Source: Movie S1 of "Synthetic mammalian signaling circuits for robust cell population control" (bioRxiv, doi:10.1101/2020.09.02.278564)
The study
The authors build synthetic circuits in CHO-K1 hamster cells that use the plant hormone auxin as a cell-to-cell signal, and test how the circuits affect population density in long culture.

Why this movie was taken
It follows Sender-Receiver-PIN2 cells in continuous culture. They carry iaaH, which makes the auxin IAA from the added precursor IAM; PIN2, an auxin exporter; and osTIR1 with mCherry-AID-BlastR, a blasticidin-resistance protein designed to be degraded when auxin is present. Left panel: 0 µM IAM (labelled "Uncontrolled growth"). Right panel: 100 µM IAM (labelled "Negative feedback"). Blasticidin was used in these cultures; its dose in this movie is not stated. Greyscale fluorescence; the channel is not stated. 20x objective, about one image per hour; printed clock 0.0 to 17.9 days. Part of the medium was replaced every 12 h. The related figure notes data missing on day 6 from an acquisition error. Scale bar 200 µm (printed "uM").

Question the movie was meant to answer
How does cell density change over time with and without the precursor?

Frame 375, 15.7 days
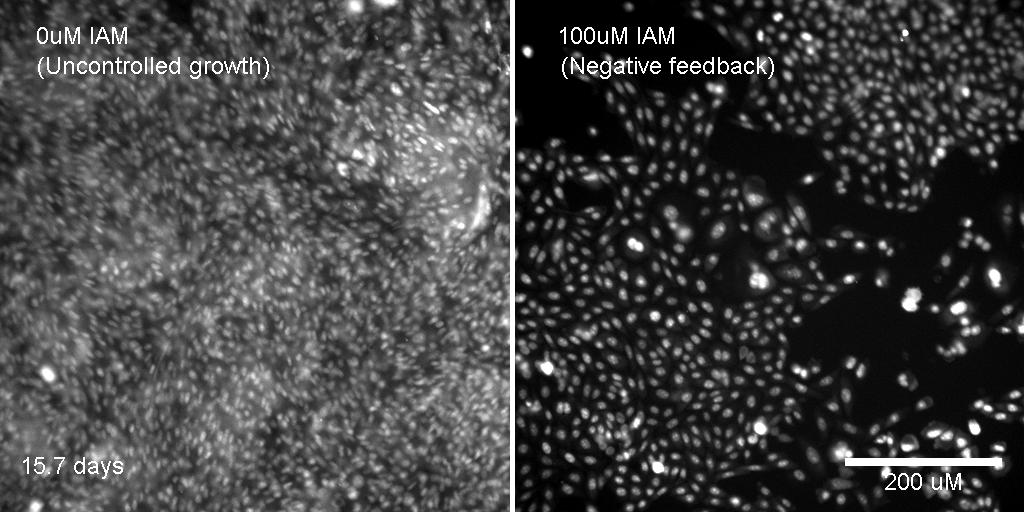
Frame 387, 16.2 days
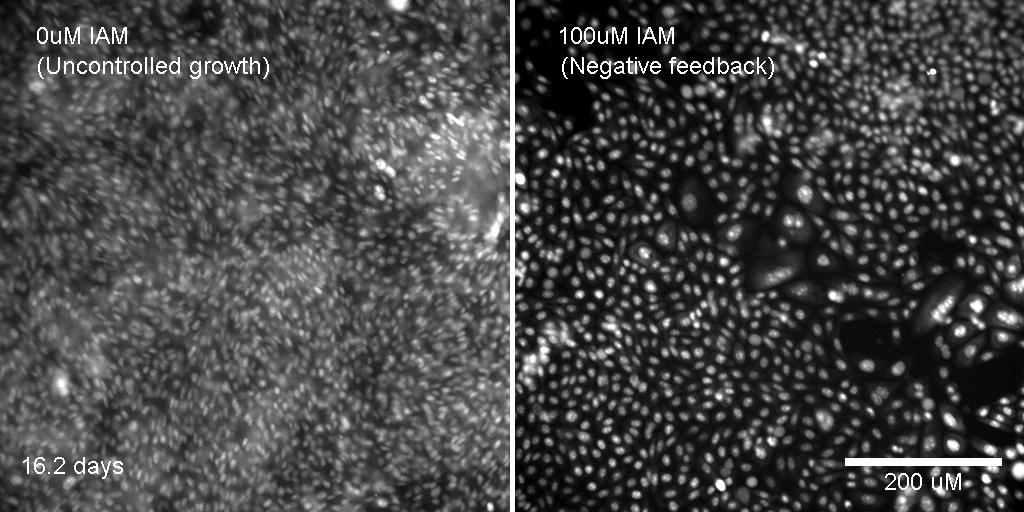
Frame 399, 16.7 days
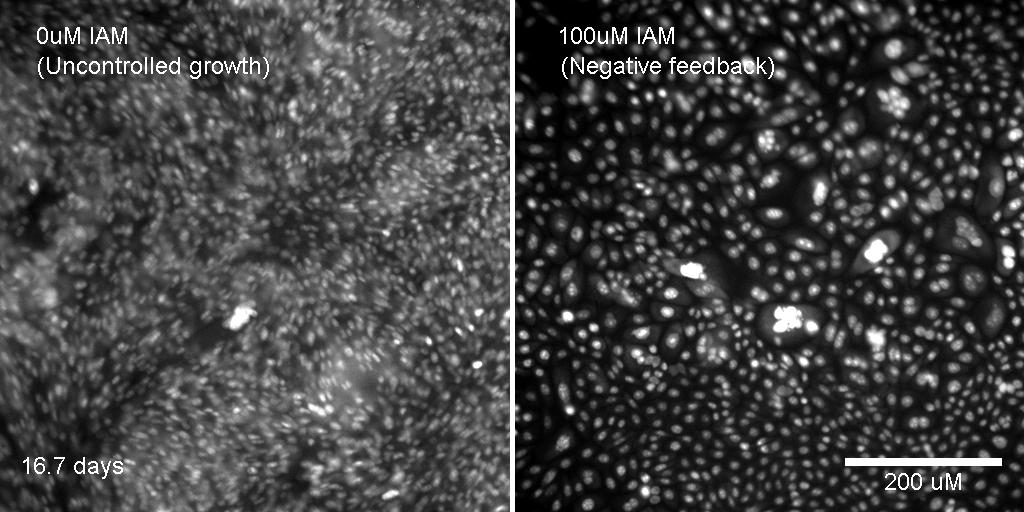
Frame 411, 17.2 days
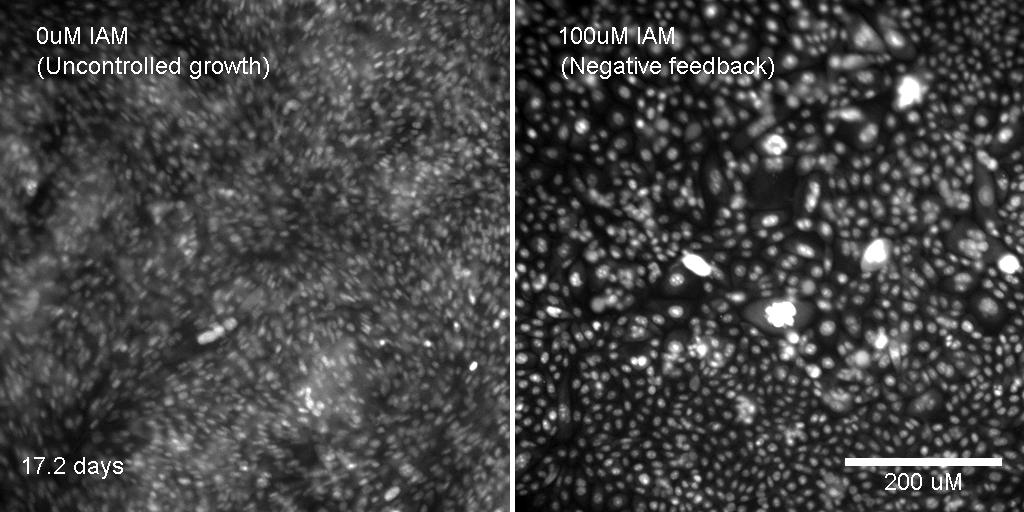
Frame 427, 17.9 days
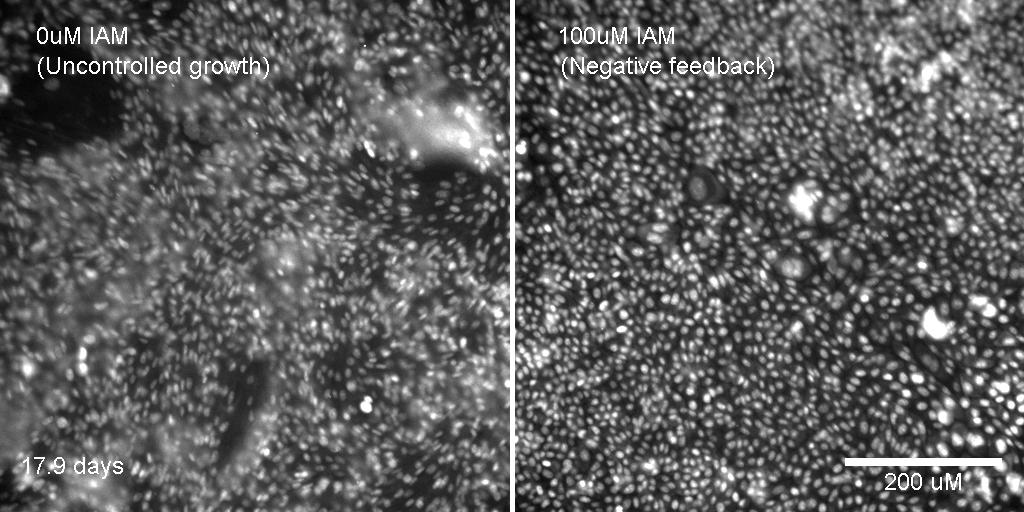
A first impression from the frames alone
Second expansion passes the density of the first crash more than twofold without thinning. Seen: the first population began to thin near 600 nuclei per field, never fully confluent; the second passes about 900, 1,250 and then about 1,650 nuclei with no visible loss. Inference: a fixed density threshold should have acted earlier. Either the control depends on accumulated IAA exposure rather than instantaneous density, or the dish as a whole was emptier than this field, or the cells are less sensitive. The background's simple negative feedback does not predict which.

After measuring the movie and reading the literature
Regrown cells ignore the crowding limit
In the one field filmed, engineered hamster cells that had almost all died at a moderate density grew back to roughly 1.6 to 2.9 times that density without a second die-off before filming stopped; the authors already plot such rebounds and attribute them to cells that respond less to the auxin signal.

What cannot be tested comes first: the movie does not report BlastR or auxin, and it ends before a second crash could be ruled out. It shows density only, in one field of one well.

The circuit kills cells when shared auxin lowers their blasticidin resistance. In that field the first population peaked at 611 nuclei (frame 144) and fell to 11 by frame 193. The second passed that peak at frame 374, stayed above it for about 53 h and ended 2.66 times higher. The direction holds in 12 of 12 detector settings and 16 of 16 tiles; 'more than twofold' holds in 9 of 12 settings, since broad detectors give 1.6-1.95. A 6% fall over the last ten frames may be crowding or slight loss. Frames 399-411 show another field in both panels; the original returns, judged by its giant cells.

Of the reader's three explanations, the paper supports reduced sensitivity in these cultures. It reports that populations returned to unregulated levels. Ten of ten endpoint lines responded less to auxin than parental and no-IAM lines, though one kept about half the response, and a pilot line survived auxin plus blasticidin. Degron mutations were found in three of ten lines at 6.6-24%, with no test of cause. By my reading of the plots, seven of ten wells clearly exceed their first peak and three do not, or not yet; some sag afterwards.

The other explanations are not eliminated for this field. The well mean was only about 73% at day 17 against a first peak of 59-60%, so this field runs ahead of its well. A nuclei-hours proxy passed its first-cycle maximum 37-46 h before the end, which argues against a fixed exposure threshold, but it treats the field as the well.

Movie S2 speaks against reading escape from overshoot alone: its second peak also exceeded the first (597 against 504 spots), then fell to half about 50 h after crossing; only the third expansion lasted. In S3 the second expansion held at 0.99-1.0 of the area for days 20-33. Figs 6B and S5A show both outcomes.

Takeover by mis-sensing cells was predicted (PMC5488663), and degron resistance has been described since (PMC13325307). The observation is real; its likely cause is the authors' own and is inferred here. Nothing biological is left as new. Whole-well counts with BlastR fluorescence to about day 21 would settle this field.

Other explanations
1. Whole well emptier than this field. For: shared auxin pool; the well mean passes its first peak only about half a day before the plot ends. Against: the 2 sister wells at 200 ug/ml reach about 92-94% well-wide, one staying above its first peak for about 3.5 days. Test needed: whole-well counts past day 17; not available. About 20% as main cause in this field.
2. Accumulated exposure or lag. For: S2 overshot 1 of 1 first peak and crashed at a similar lag; S1 ends at 53 h. Against: a nuclei-hours proxy passes its first-cycle maximum 37-46 h before the end and finishes 2.6-3.0 times above it, for half-lives of 12-48 h. That proxy assumes this field represents the well, which Fig 4C contradicts in cycle two; and S2 too passed its first-peak proxy (1.7-2.2 times) before crashing, so passing it is no proof of escape. About 10%.
3. Less signal made (iaaH or PIN2 loss) or weaker blasticidin. Not testable here; the sensing change under added IAA makes it unnecessary. About 4%.
4. Counting, stage or display artefact: against it, 12 of 12 settings and 16 of 16 tiles. Under 1%.

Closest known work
Nearest: the source preprint 10.1101/2020.09.02.278564 (opened): same movie, same finding, same explanation. Left as new: only the nuclear counts and the frame 399-411 displacement, both of technical value.
PMC5488663, Karin & Alon 2017 (opened, passages): theory that mutants misreading the signal take over simple feedback circuits; no engineered cells.
PMC13325307, Hyle 2026 (opened, passages): resistance to the auxin degron in mammalian cells, including miniAID P23S and reduced or mutant OsTIR1; same class of escape, no density circuit.
PMC2912849 (opened, keyword passages only): oscillating bacterial suicide circuits; those passages did not describe escape.
Balagadde 2005: cited by the source for oscillations, not opened.

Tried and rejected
First count included the separator line; replaced, so the 30 h doubling and exposure figures of a check are dropped. Faster second rise (doubling 13.9 h against about 25 h, no-IAM panel about 16 h) is not used: immigration confounds it. No image overlap was found for frames 398-399 or 398-412; the gap was interpolated for the exposure proxy only. My earlier wording that S3 stayed dense at every later frame was too strong and is corrected with a check. Brightness was not used as a BlastR readout.

